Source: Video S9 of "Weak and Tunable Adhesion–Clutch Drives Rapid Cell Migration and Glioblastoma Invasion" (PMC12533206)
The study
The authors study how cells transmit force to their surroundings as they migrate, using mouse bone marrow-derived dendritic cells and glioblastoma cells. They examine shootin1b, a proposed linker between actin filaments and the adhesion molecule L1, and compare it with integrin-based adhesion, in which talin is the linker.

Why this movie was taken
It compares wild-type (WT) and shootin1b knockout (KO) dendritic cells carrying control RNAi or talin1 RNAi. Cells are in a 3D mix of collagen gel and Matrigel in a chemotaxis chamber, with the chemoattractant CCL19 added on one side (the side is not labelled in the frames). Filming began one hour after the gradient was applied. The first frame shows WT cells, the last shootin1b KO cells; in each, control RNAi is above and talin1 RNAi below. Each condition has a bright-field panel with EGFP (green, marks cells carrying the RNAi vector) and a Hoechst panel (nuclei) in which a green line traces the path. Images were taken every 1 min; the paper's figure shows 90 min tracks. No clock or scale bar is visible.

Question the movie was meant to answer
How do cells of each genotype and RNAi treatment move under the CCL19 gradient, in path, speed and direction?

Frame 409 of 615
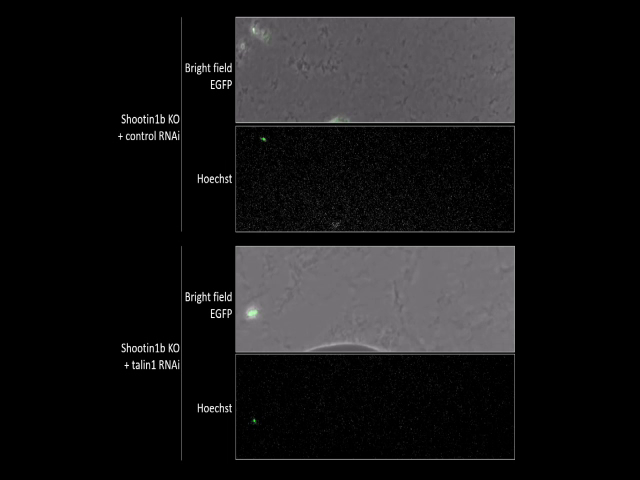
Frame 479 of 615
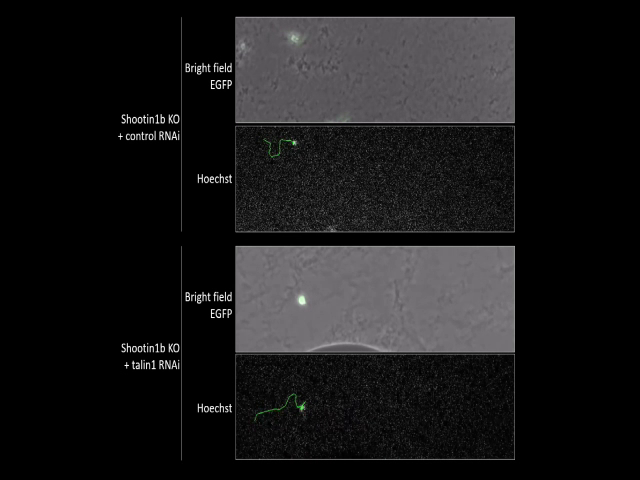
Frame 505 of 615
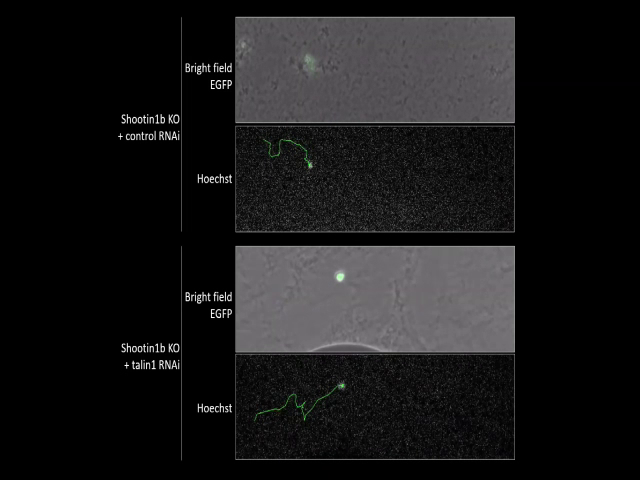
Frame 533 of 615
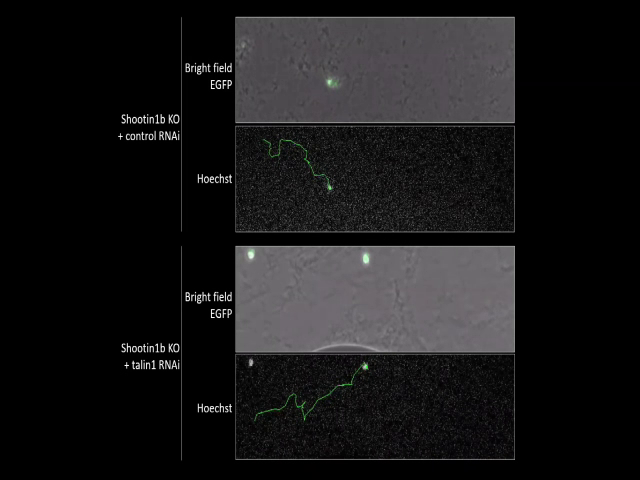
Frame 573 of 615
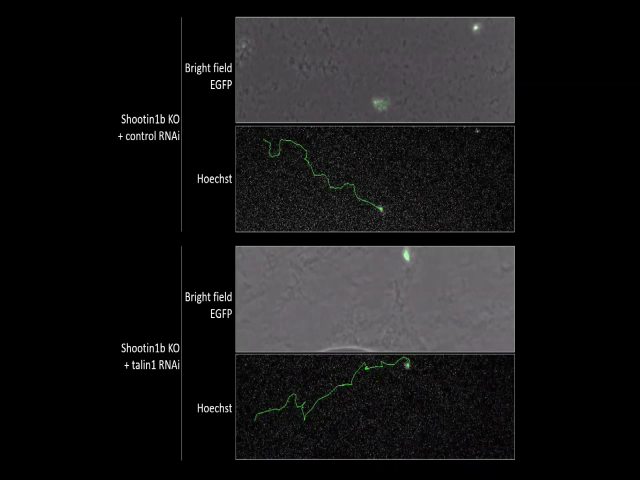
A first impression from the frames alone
Knockout runs look as fast as wild-type cruising, so lost progress may come from stalls and sideways travel. Seen: from 487 to 503 the tracked knockout talin1 RNAi cell covers at least as much ground as the WT control cell does over a similar number of movie frames (157 to 173). From 533 to 550 its neighbour advances at about that pace too, while the tracked cell barely moves. Inference: removing both linkers may change how often or how long a cell moves, or where it points, more than its top speed. That would fit an intermittently engaged clutch better than uniformly weaker force. It depends on equal scale and playback, which are unverified.

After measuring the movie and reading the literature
Knockout cells differ: one sprints, two run slower
Of three immune cells lacking the linker shootin1b that could be tracked, one (which also carried talin1 RNAi) made bursts as fast as normal cells between long stalls while two ran more slowly, so the movies do not show that losing the linkers leaves running speed intact.

The decisive test, many matched 1 min tracks cut into runs and stalls, could not be run here. The one many-cell movie I tried, lymph-node Video 10, failed its positive control: my tracking missed the speed difference the paper reports. Video 8 did not decode. What follows rests on single cells.

The reader's comparison is real. The shootin1b knockout cell with talin1 RNAi moves 36.9 px between frames 487 and 503, against 28.5 px for the wild-type control at 157-173, and then 1.8 px at 533-549 while its neighbour moves at 1.76 px/frame. These are picked stretches. The neighbour averages 1.38 px/frame over all its visible frames.

In all 16-frame windows, the doubly affected cell has a wild-type-like maximum (3.23 v 3.34 px/frame) but is below 0.6 px/frame in 24% of them; the two wild-type cells never are. The knockout with control RNAi behaves otherwise: its maximum is 1.79, close to the wild-type median of 1.73, with few stalls (2%; 6% v 5% in shorter windows). In Video 5 the knockout cell is both slower at its 90th percentile (3.26 v 8.86 px/min) and more often stalled (22% v 8%).

So running speed is lower in 2 of 3 tracked knockout cells and kept in 1 of 3; stalling is raised in 2 of 3. Both knockout cells in this movie are also less direct, 0.67 and 0.65 against 0.87 and 0.84. Stalls and sideways travel may contribute; unchanged run speed is not supported beyond one cell.

Timing and scale limit even this. Clips start out of step and hold images unequally, the doubly affected cell jumps 28.6 px after its opening freeze, and a held image falls inside its burst. Only wild-type panels have scale bars in Fig. 5D, and these hint at a 12% difference between panels. EGFP blobs are larger in the wild-type control.

The paper reports lower mean speed and chemotaxis index in knockout cells and plots their sideways spread (Figs 4, 5). I saw no run/stall split in the passages read; supplementary figures would not open. The nearest other paper opened, PMC10110959, describes switching between fast and slow modes in dendritic cells in 2D. New here is only one such cell with both perturbations. Why it stalls, whether talin1 was lost in it, and whether a clutch engages intermittently are all untested.

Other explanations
A. Reader's reading, that loss of both linkers changes stalls and direction more than run speed. For: 1 of 1 tracked doubly affected cell (mean window speed when above 0.8 px/frame 1.64 v 1.78; stalls 24% v 0), plus one stretch of its neighbour; more stalling also in Video 5 KO. Against: 2 of 3 KO cells run slower; KO control shows the pattern named as refuting (slower runs, 8-frame stall fraction 6% v 5%), although below 0.8 px/frame it spends 9% v 2% of 16-frame windows. Talin1 loss in these cells was not checked here; the legend's knockdown blot is in HEK293T cells. About 12%.
B. Playback artefact. For: clips start out of step, images are held, 28.6 px jump at 443-445, and a hold at 491-493 followed by a 13 px step inside the burst. Against: the burst also spans updated images before the hold (10.8 and 11.6 px steps) and most frame pairs in the stalls are updated. May inflate peak speed; about 15% as the main cause.
C. Unequal magnification. For: EGFP blob area is larger in WT control (95-143 px for the tracked cell in most sampled frames) than in KO talin1 (62-76 px); possible 12% difference between WT panels. Against: WT talin1 area (47-87 px) is like KO talin1; area also depends on brightness. About 5%.
D. A local obstacle in the gel. Not testable. About 3%.

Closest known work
Source paper PMC12533206 (opened, passages): same cells; lower mean speed and direction in KO; no run/stall split in what I read. Nearest other paper opened: PMC10110959 (passages): bone marrow-derived DC tracks in 2D switch among slow-diffusive, slow-persistent and fast-persistent modes (2.58, 2.21, 6.27 um/min). Same: intermittent fast and slow phases in such cells. Differs: 2D, and the passages read did not involve shootin1b or talin. What is left as new: one KO+talin1 RNAi cell doing this in 3D under CCL19, with WT-like bursts. Not opened, search result only: PMC4491822 (immature DCs slow when myosin IIA goes to the front) and PMC9395945 (gradient and directional persistence).

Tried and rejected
Video 10: four segmentation and linking settings, 45-91 tracks per colour, no clear green/magenta difference in mean, 90th percentile, stall fraction or moving speed (p 0.23-0.93 for the three settings tested; a check stopped before its tests). The paper reports KO slower there (S8 legend), so the tracker failed its positive control and this null does not count. Video 5: 180 min over the file was assumed; apparent update counts differ between panels (93 v 213 of 525, threshold-dependent), so playback is not verified equal. Phase correlation gave near-zero drift in WT talin1 and KO control, and implausible shifts in WT control and KO talin1: drift unmeasured there. First KO talin1 track was lost and redone. Folders other1, other9 and other12 existed before I opened anything; I used only those returned by open_other_movie. My first version of this report said stalls appeared only in the doubly affected cell; Video 5 contradicts that and it is withdrawn. Fig. 5E was not digitised.

